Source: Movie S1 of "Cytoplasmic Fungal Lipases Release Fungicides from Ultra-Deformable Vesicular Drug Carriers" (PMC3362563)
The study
The author treats hyphae of the fungus Ustilago maydis with terbinafine, a poorly water-soluble fungicide that inhibits an enzyme of sterol synthesis. The drug is given either naked or inside Transfersomes, deformable lipid vesicles containing the surfactant Tween 80. Organelles labelled with GFP markers are then examined by live imaging.

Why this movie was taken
It is part of the survey of organelle organization after treatment, generally examined after 30 min of exposure; the exact exposure for this movie is not stated. It shows the endoplasmic reticulum in the presence of 30 µg/ml terbinafine in Transfersome vesicles. The signal (grey-scale, single panel) is GFP carrying an endoplasmic reticulum targeting sequence and a retention signal. Earlier work described this organelle in untreated hyphae as a peripheral network of tubules. The printed clock reads seconds and milliseconds and runs from 00.000 to 09.935. Scale bar 5 µm. No untreated control is in this file.

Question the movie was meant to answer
How is the endoplasmic reticulum organized, and how does it behave over several seconds, in a hypha exposed to vesicle-delivered terbinafine?

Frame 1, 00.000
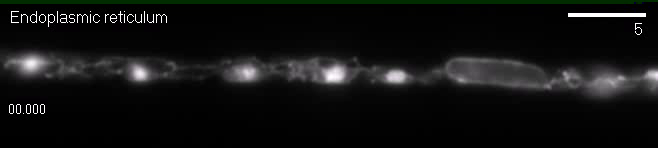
The endoplasmic reticulum (ER) in this *Ustilago maydis* hypha is still a connected membrane system, but much of its GFP marker is concentrated in compact bodies. The marker fills the ER lumen, so it traces both the peripheral tubules and the nuclear envelope, which is continuous with them. The long oval outline, about 6.5 µm by 1.6 µm, is most likely the envelope of the nucleus, stretched along the narrow cell.

Normally the ER folds secretory proteins and makes lipids, and earlier work in this fungus showed that its tubules move along microtubules, driven by dynein. It is also close to the drug's target: terbinafine blocks squalene epoxidase, an ER-associated enzyme, so squalene builds up and ergosterol runs short. The experiment asks whether vesicle-delivered drug disturbs this membrane's layout and motion.

Fine strands and small loops persist between the bodies, so the network has not wholly collapsed. The bodies, roughly 1–1.5 µm across and several micrometres apart, are not typical of a tubular network. They may be stacked or clumped membrane, swollen lumen, or marker delivered to vacuoles. Near the nucleus, a short tubule and a knot lie over a diffuse glow, probably a similar body out of focus. Without a control, none of this can yet be assigned to terbinafine, and one frame cannot show motility.

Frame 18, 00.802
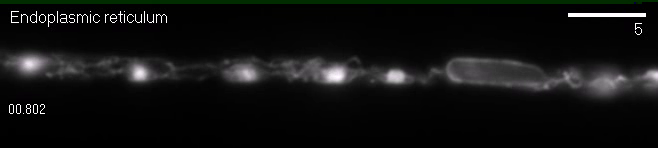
The fine ER tubules are still mobile and flexible, while the compact bodies and the nucleus hold their positions. On the nuclear side of the brightest body, a small knob of membrane opens within 0.8 s into an arch with a dark gap beneath it, and the thin tubule leading to the nucleus's near end becomes a clearer zigzag reaching the envelope. The small ring beside the nucleus's far end keeps its open centre, so not all of the network is changing at once. Part of these changes could be strands moving into focus.

Such small bends could come from motor pulling on tubules or simply from thermal and cytoplasmic jostling. No tubule makes a sustained directed run here, so dynein-driven transport is not yet shown. The membrane has at least not become rigid.

The bodies neither travel nor visibly exchange material with neighbouring strands. They are probably too bulky to be shaken like a tubule, or are anchored, but under a second is too short to call them immobile or to tell clumped ER from vacuoles.

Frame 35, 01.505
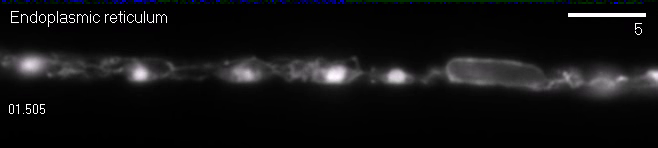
The ER network goes on reshaping locally without any net transport. In the mesh against the brightest body, the strands bordering a V-shaped gap shift over about 0.7 s until they outline a rounder, more closed loop, while the arch between that gap and the body narrows to a small peak. The change is gradual, which suits strands sliding or bending within a flexible mesh. A new junction is possible, since ER tubules in other cells fuse into rings, but a strand drifting into focus or crossing at another depth would look the same.

The bodies keep their places and much of their brightness as the membrane around them moves, so nothing suggests that they are gathering or releasing ER on this timescale. Close contact with the mesh would fit clumped ER, but blur also allows a separate compartment lying beside it. The nuclear envelope keeps its shape, and still no tubule makes a directed run.

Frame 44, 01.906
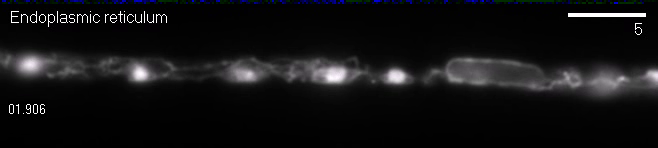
The ER tubule arching over the body midway along the visible hypha is bowing away from it, another local flexing of the network. Over 0.4 s the membrane between them thins out and a dark gap opens, leaving a continuous arch with a distinct leg on the side away from the nucleus. The arch's peak barely moves, so the tubule is probably held there, perhaps at a junction or a cortical or microtubule contact, while its flank shifts. The change builds gradually, which suits a slack tubule bending; a strand rising into focus could contribute.

The body stays put as the tubule lifts off, so at least part of its outline is not tightly bound to the overlying membrane. That slightly favours a discrete compartment or compact ER mass touched by tubules, but hazy membrane still joins its nuclear-facing side, so continuity remains possible. The nuclear envelope and the strands beside it hold their shape, and no directed tubule run appears.

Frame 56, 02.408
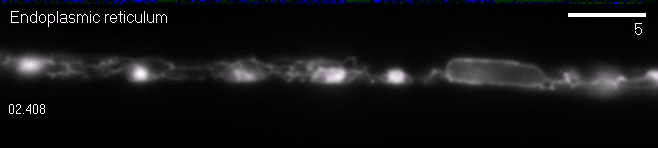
The compact bodies now look internally dynamic, though they stay in place. In the brightest one, the dim lobe on the side away from the nucleus gains a clearer, brighter rim around a darker centre over 0.5 s, while bright signal extends from the core along that lobe's upper edge. The body is therefore probably not a solid marker mass: folded or curled ER around cytoplasm would fit, as would a vesicle or vacuole whose marker is unevenly spread. Lumenal GFP could be redistributing, but a small rotation or tilt through focus could give the same picture.

The membrane above this lobe changes from a hazy patch into a distinct strand with a dark gap beneath it, so network and body are at least partly separable here too. The body midway along the hypha dims and becomes more diffuse, and its brightest part shifts roughly 0.2 µm away from the nucleus within an outline that stays put. Its neighbour stays bright, which favours local movement, redistribution or defocus over general bleaching. The earlier impression of stable bodies holds for overall position, not for internal pattern.

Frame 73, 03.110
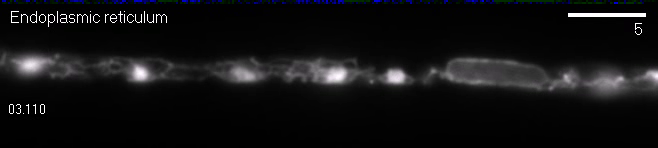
The lobe on the brightest body now looks more like a loop of neighbouring ER lying against it than part of the body itself. Over 0.7 s its bright rim, on the side away from the nucleus, gradually loses definition and breaks up into a hazy mesh, while the core stays bright in almost the same place as a more compact, rounded mass. This weakens my earlier reading of internal dynamics: a flexible tubule or small sheet shifting beside a stable core would explain both the lobe's appearance and its loss, although tilt or defocus could contribute.

The strand above the body behaves similarly. A dark gap widens beneath it, and the small arch on its nuclear side first flattens and then regains a distinct leg, without travelling along the hypha. Such back-and-forth bending fits a tethered, slack tubule better than a sustained motor-driven run. The core shows no clear gain of marker as the lobe fades, so absorption of the lobe is not supported. The other bodies and the nuclear envelope hold their positions.

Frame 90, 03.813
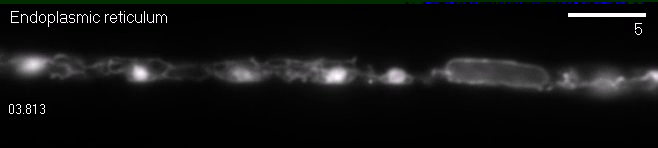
An ER tubule now makes a directed run. From the nuclear-facing shoulder of the body farthest from the nucleus, a bright tip moves along the upper cell edge toward the nucleus and draws a thin tubule out behind it. The tip covers about 0.5 µm in 0.5 s, roughly 1 µm/s, and then stalls. Steady one-way movement at this speed fits a tubule pulled along a microtubule by a motor. In this fungus ER tubules can also be dragged by moving early endosomes (PMC5176036); neither motor nor endosome is visible here. A strand merely tilting into focus would be less likely to show a compact tip advancing evenly.

As the run ends, the body itself creeps roughly 0.15 µm the same way over about 0.3 s, while the neighbouring bodies stay in place, so whole-cell drift cannot explain it. Tension passed along the tubule could do this, which favours connected ER over an isolated vacuole, although marker shifting inside a blurred body could also move its centre. The strand on the body's far side fades meanwhile. My earlier notes, which had this body holding position, now need this small exception.

The body nearest the nucleus becomes dimmer and rounder, with a short taper toward the nucleus, probably through slight turning or defocus. The nuclear envelope keeps its elongated shape.

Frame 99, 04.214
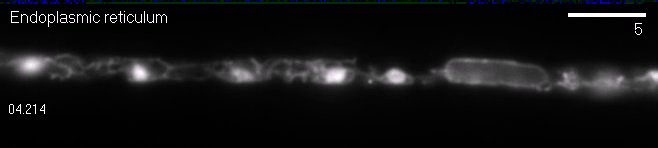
The ER body farthest from the nucleus reverses its recent movement, which supports a tethered structure rather than transported cargo. It keeps its place for about 0.2 s while its outline becomes slightly elongated toward the adjoining loop. Over the next 0.2 s its centre moves back about 0.15 µm away from the nucleus and becomes rounder and sharper. The adjoining loop's lower part hardly moves, so this is not whole-cell drift.

The tubule that ran out from this body does not retract with it. Its outer end stays near where it stalled, and membrane beyond it curves over to meet the mesh, so that a continuous arch now spans the loop. A new junction could hold the tubule there, although an overlying strand could look the same. The body's shoulder narrows into a neck at the arch's base, and a faint strand on its far side becomes clearer again, so links on both sides could let it rock. Opposing motors, elastic recoil or cytoplasmic jostling could all drive the return; refocusing may explain the sharper core.

In the mesh on the far side of the brightest body, a strand meeting the upper cell edge shifts away from the nucleus by more than half a micrometre as the loops there open. Motor pulling or a sliding junction could cause it. The nuclear envelope and other bodies hold position.

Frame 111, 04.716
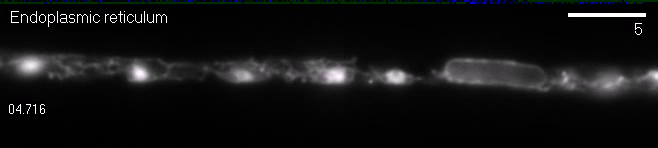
The ER on the far side of the nucleus, previously mostly a diffuse glow, now resolves into a tubule running along the body there. The short oblique tubule at the body's outer end first lengthens toward its lower side over about 0.2 s. A second strand then brightens gradually along that lower side, until the two form a shallow V by 04.716. The oblique tubule's upper end barely moves, so this is not a run along the hypha. A flexible tubule sliding or bending over the body, or rising into focus, fits better than new membrane or a marker influx, because the surrounding haze does not visibly empty.

The loop beside the body farthest from the nucleus flattens into an irregular mesh, and the slanting strand above the mid-hypha body disappears within about 0.3 s, so the tubules keep flexing along the cell. Meanwhile, the farthest body does not repeat its rocking, suggesting that movement was intermittent. The other bodies and the nuclear envelope stay in place.

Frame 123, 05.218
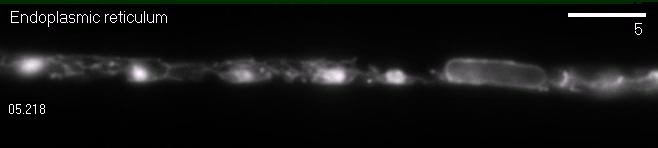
The ER tubule on the far side of the nucleus undoes most of its recent rearrangement. The lower arm of its V fades into the surrounding haze within about 0.2 s, while the oblique arm stays at the body's outer end, becoming shorter and more upright. The loss is about as quick as the appearance, and no membrane moves off along the hypha, so a tethered tubule swinging back, or slipping out of focus, fits better than retraction by a motor or ER breakdown.

The bright ER mass beyond it also dims, and its strand toward this tubule becomes fainter. The two could be shifting together through a shared link, but their connection is not resolved, and a local change of focus would look similar.

Beside the nucleus, the knot resolves into a more distinct upright, kinked tubule, so flexing continues there too. The nuclear envelope and the other bodies hold position, which argues against whole-cell movement. Mobility in this interval is local and largely reversible, with no further directed run.

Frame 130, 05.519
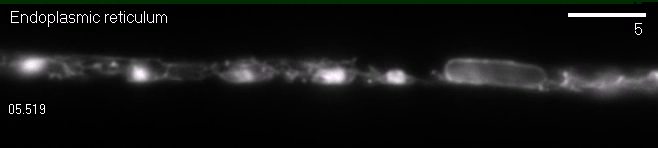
The ER tubules beside the far-side body are rearranging again, and this time membrane builds up on the body's nucleus-facing side instead of re-forming the earlier V. At first only two faint patches mark its lower edge. Both become clearer over about 0.2 s, and by 05.519 they merge into a nearly continuous strand running along the body toward the nucleus. The oblique tubule at the outer end leans over and becomes fainter, its lower end reaching slightly toward the nucleus while its upper end stays put, again consistent with a tethered tubule pivoting.

The patches brighten in place rather than travelling, so the strand is more likely existing tubules bending or settling into focus than a tubule growing along the hypha. Nearer the nucleus, the kinked upright tubule loses definition as a lower strand extends from its base toward the body, so the two changes may be linked, although their junction is unresolved. The nuclear envelope and compact bodies stay in place.

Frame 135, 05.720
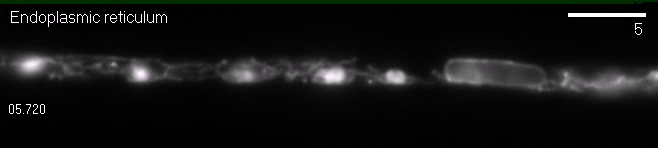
The ER changes little over these 0.2 s, but the sparse stretch between the nucleus and its nearest compact body hints at how the two may be linked. A small ER spot just off the nuclear envelope stays in place, while the haze behind it resolves slightly into an oblique tail leading to the envelope's lower shoulder. This is probably a short tubule rooted in the envelope and bending into view. The change is too faint to distinguish from a slight focus shift, and the tubule neither grows nor runs toward the body.

Along the cell's lower edge, a very dim strand continues from the body's taper toward the nucleus. It would fit a connected ER body, but out-of-focus cortical ER could look the same. On the far side of the nucleus, the oblique tubule fades further into the haze. The nuclear envelope and compact bodies hold position, so motion remains local and tethered.

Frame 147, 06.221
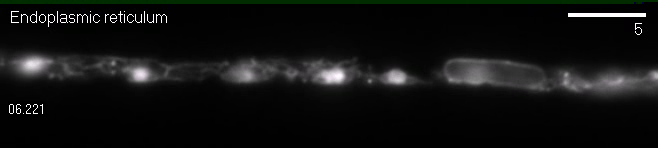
The nucleus stays put while ER-marked material associated with it shifts along its surface. A diffuse patch within the envelope's outline gradually withdraws from the end facing the compact bodies, leaving a darker zone behind its trailing edge, which retreats by about half a micrometre in 0.5 s. The marker should be excluded from the nucleoplasm, so this is probably out-of-focus ER sliding above or below the nucleus, or a tilt of the envelope's own upper or lower face. The steady shift of one edge against a fixed rim argues against simple bleaching, but not against a small focal change.

The bright spot at the envelope's lower shoulder shrinks and dims in the same period, and the spot and tail just outside it fade. These may be parts of one shifting tubule, although no connection is resolved; their loss leaves the proposed root in the envelope unconfirmed. The nearest compact body becomes rounder and its taper clearer without moving toward the nucleus.

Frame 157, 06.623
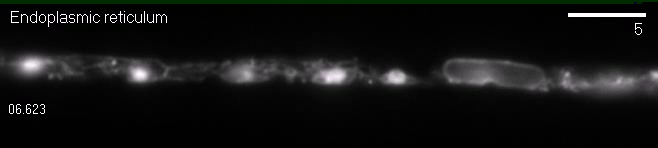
The nuclear envelope is locally deformable. A shallow dent in its lower side, already present at 06.221, deepens over 0.4 s into a small arch with a bright rim, while its apex shifts roughly 0.2–0.3 µm away from the compact bodies. The opposite side and both ends of the nucleus stay put, so the nucleus is not being carried along. My earlier notes that the envelope kept its shape therefore need this exception.

The diffuse patch travels the same way and ends up dimmer and broader beside the dent. That joint movement makes a tilt or fold of the envelope's own face more likely than independent ER sliding over it, although a tubule pressed into the dent could look similar. An unlabelled organelle passing the nucleus, or a microtubule or motor acting on the envelope, could probably indent it; neither is visible here. The progression is gradual, with the clearest change at the end, and the compact bodies hold position, which argues against whole-field defocus.

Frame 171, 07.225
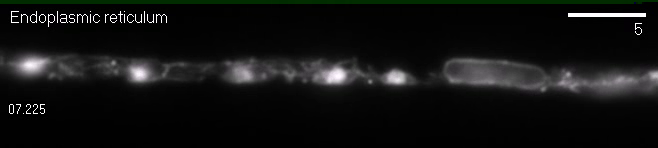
The ER makes a second directed run, this time beside the body second farthest from the nucleus. The arm reaching from that body toward a branched junction fades by about 6.9 s, and the junction's upright strand straightens. Its upper end then bends over, and a bright tip advances about 1 µm along the upper cell edge toward the nucleus within roughly 0.3 s, leaving a tubule behind it. The body stays put. A tubule freed from the opposing pull of the lost arm and drawn along a microtubule would behave like this. The arm may instead have left focus, and marker spreading through a faint strand already lying along the edge could add to the apparent extension.

The nuclear envelope springs back: its dent, about 0.2 µm deep at 06.623, flattens over about half a second to almost nothing by 7.15 s. The rest of the nuclear outline barely moves. Such recovery fits an elastic envelope relaxing after a passing organelle, a pressing tubule or a cytoskeletal force lets go; none of these is visible, and the dent rotating out of focus could look similar. Its apex shifts about 0.3 µm farther from the compact bodies as it fades, which would suit something sliding past. The bright signal beside the dent spreads and dims in step, supporting my reading that this patch was partly tilted or folded envelope, although a diffuse glow and a brighter stretch of rim remain.

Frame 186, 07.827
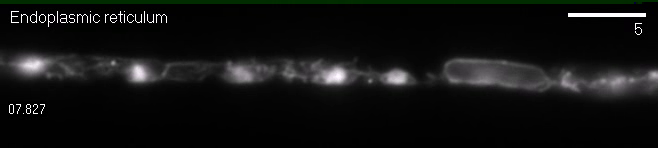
The tubule that set out from the second-farthest body continues its run, more slowly. Its tip advances a further half micrometre or so along the upper cell edge toward the nucleus, at about 1 µm/s, and by 07.8 s reaches the mesh beside the mid-hypha body, so ER now bridges the gap between the two bodies. A sustained one-way run of this length fits motor pulling better than slack bending, although the motor is not seen.

The nuclear envelope now appears linked to the tubules on its far side, the end away from the compact bodies, which supports one continuous ER. At 07.225 a small spot sits at that end's lower shoulder. Within about 0.2 s it becomes a short strand, and by 07.6 the envelope's rim draws into a tapered tip pointing toward the neighbouring tubule. A tubule rooted in the envelope and swinging into view is likely, although its far junction is unresolved. The knot beside it opens into a kinked strand whose lower leg leans away from the nucleus.

Farther out, the ER over the diffuse far-side body becomes more beaded, probably by tethered membrane shifting or lumenal marker redistributing. On the nucleus's lower side a shallow dent, about 0.1 µm deep, returns near its earlier site around 7.6 s and weakens again, so whatever pressed on the envelope may still be close by; at this depth a slight tilt could explain it.

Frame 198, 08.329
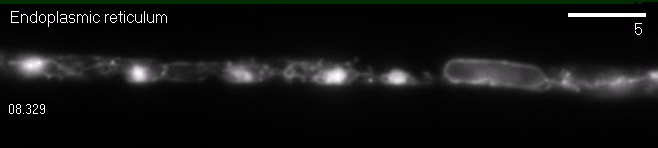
The ER beside the mid-hypha body reshapes by bending between held points, as much of the network has done. Two marker spots on the body's nuclear-facing side begin side by side and draw together over about 0.2 s. The one nearer the body then moves roughly 0.3 µm toward the lower edge, mostly between 08.03 and 08.23, while its partner stays nearly in place. By 08.329 they line up with a third, lower spot. A beaded tubule pivoting around the body, or tubules seen partly end-on, would look like this; two independent ER-marked vesicles are less likely but not excluded. A dark gap keeps the chain distinct from the body, whose core shows no matching loss of marker.

In the mesh beside the brightest body, strands now outline a small ring, and beyond the nucleus the beaded ER reads more as one wavy tubule. Both could be bending or refocusing. Along the upper cell edge, the tubule that ran in from the second-farthest body stays extended but shows no further fast advance, so it did not simply spring back. The compact bodies and nucleus keep their positions.

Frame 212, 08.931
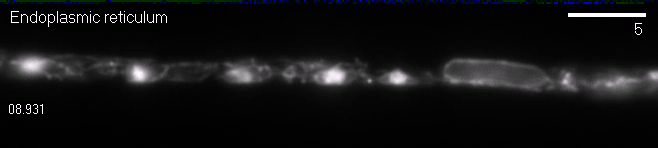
The ER around the brightest body now looks like a thin cage around a dense core, while the core keeps its place. At 08.329 a faint envelope narrows from its nuclear-facing side into a strand. Over about 0.3 s this taper rounds into a curved rim with a dimmer space inside, and a similar outline appears on the opposite side. Tubules or a small sheet wrapped around the body would look like this, which strengthens my reading that the early lobe was neighbouring ER, although a hollow compartment with a bright interior remains possible.

From about 08.73 the core's upper edge draws into a small peak reaching toward the overlying mesh. A tubule pulling on it, or crossing in front of it, would explain this; true continuity is unresolved. Beside the mid-hypha body, the beaded chain closes over about 0.3 s into a ring around a dark centre. A tubule curling round until it meets itself or a neighbour would do this, though strands crossing at different depths could too. The nucleus and other bodies hold position, with no new fast run.

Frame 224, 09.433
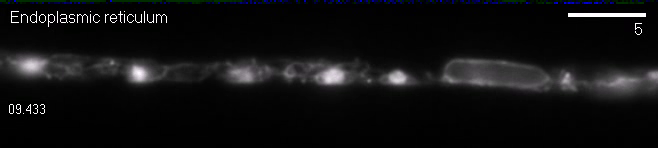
The ER loop attached to the body farthest from the nucleus flexes while both ends appear held, which again fits tethered membrane. The body's nuclear-facing shoulder starts as a broad ramp merging into the loop. Over 0.5 s it narrows to a short peak, while the loop's upper strand thins and its dark interior becomes clearer. The small spot on the loop's lower side and the body's core barely move. A slack tubule straightening between its attachments would explain this. The strand may also have partly separated from the shoulder, or shifted in depth, so continuity with the body is still not proven. The core shows no marker gain to suggest that it absorbed the strand.

At the nucleus's near end, facing the compact bodies, the rounded lower shoulder of the envelope grows a small spur and begins to sharpen into a corner, with a faint strand running from it toward the short oblique tubule outside. A tubule rooted in the envelope and drawn tight would look like this, which supports continuity between envelope and peripheral ER, although focus could contribute. Beyond the nucleus, the wavy tubule blurs back into haze and the knot's lower leg shortens. The compact bodies and the rest of the nucleus stay in place, and no tubule makes a fast directed run.

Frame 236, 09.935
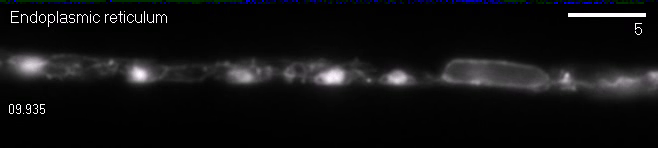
The ER beside the brightest body ends the movie still flexing between held points. On the body's nuclear-facing side, a faint patch of marker condenses into a short, steep segment over about 0.2 s. In the next 0.3 s it leans over and lengthens into an oblique strand, with its upper end shifting toward the body and its lower end aimed at a small spot that hardly moves. A slack tubule pivoting into focus would explain this. No link to the spot is resolved, and the core shows no matching change in marker. The small ring on the core's other side persists, in keeping with a surrounding cage of membrane.

Over these 10 s, the treated hypha therefore keeps flexible ER tubules and an intact nuclear envelope alongside nearly stationary compact bodies. Most movement is local flexing, but two tubules made directed runs at roughly 1–2 µm/s, so force-driven ER movement probably persists. Which motor drives it is not shown. Whether terbinafine caused the bodies, or made such runs rarer, needs an untreated control and a longer recording.

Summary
The ER is one continuous membrane system that folds secretory proteins and makes lipids, and the GFP marker in its lumen outlines both the tubules and the nuclear envelope. From 00.000 this treated hypha has fine strands and loops, an elongated nucleus, and several compact marker-rich bodies spaced along the cell. Most tubules bend, open and close loops, and often reverse within a second, as beyond the nucleus at 04.716–05.218, which suggests slack membrane held at fixed points. Two tubules do more: one runs about 0.65 µm out from the farthest body at 2.9–3.6 s, and another runs 1.5–2 µm along the upper cell edge at 6.9–7.8 s, both toward the nucleus at roughly 1–2 µm/s. The bodies almost keep their places, although the farthest one shifts about 0.15 µm as the first run ends and returns by 04.214, and the brightest part of the mid-hypha body wanders up to about 0.4 µm within its outline. The lower nuclear envelope shows a dent at 06.221 that deepens to about 0.2 µm by 06.623 and flattens by about 7.15 s, with a weak return near 7.6 s, while the nucleus stays put. By 08.931 thin membrane appears to surround the brightest body. Many small shape changes could include movement through focus.

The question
The movie answers the question partly. It shows the organization in this cell directly: an intact nuclear envelope and persisting tubules, with much of the marker in compact bodies (00.000, 05.519, 09.935). This differs from the peripheral tubular network described earlier for untreated hyphae. Behaviour over ten seconds is also visible: mostly local, reversible flexing around nearly stationary bodies, as in 04.716–05.519, plus two directed tubule runs (2.9–3.6 and 6.9–7.8 s). The runs make a complete stop of ER motility in this cell unlikely. The movie does not show whether terbinafine, the vesicles, their surfactant or imaging produced the bodies, or whether runs became rarer or slower. One hypha, without a control or pre-treatment frames, cannot settle that.

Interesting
1. The compact bodies lie roughly 4–7 µm apart and scarcely move. They could be clumped or whorled ER, swollen lumen, or vacuoles that received marker; in stressed budding yeast, ER whorls form and are taken into the vacuole (PMC4163648). I am confident of their presence and stability, not their identity. Co-imaging with an ER membrane protein and a vacuolar dye, electron microscopy, and photobleaching one body would test this; recovery would indicate exchange with the network. Empty vesicles and untreated cells are needed as controls.

2. Two tubules run steadily toward the nucleus, and the first is followed by a small shift of its parent body in the same direction, as if pulled. Motors on microtubules or dragging by early endosomes, which moves some ER tubules in this fungus (PMC5176036), could drive them. Confidence in the runs is high, in the cause low. Co-imaging microtubules and early endosomes, conditional inactivation of dynein or kinesin-3, and counting runs in treated and untreated cells would test it.

3. The nuclear envelope dents and recovers within about a second (06.221–7.15 s), and the dent slides along the nucleus together with a diffuse patch of marker. A passing organelle or cytoskeletal force may press on an elastic envelope. Confidence is moderate, because rotation or focus could contribute. Fast volumetric imaging with organelle and microtubule markers, with and without microtubule depolymerization, would test it.

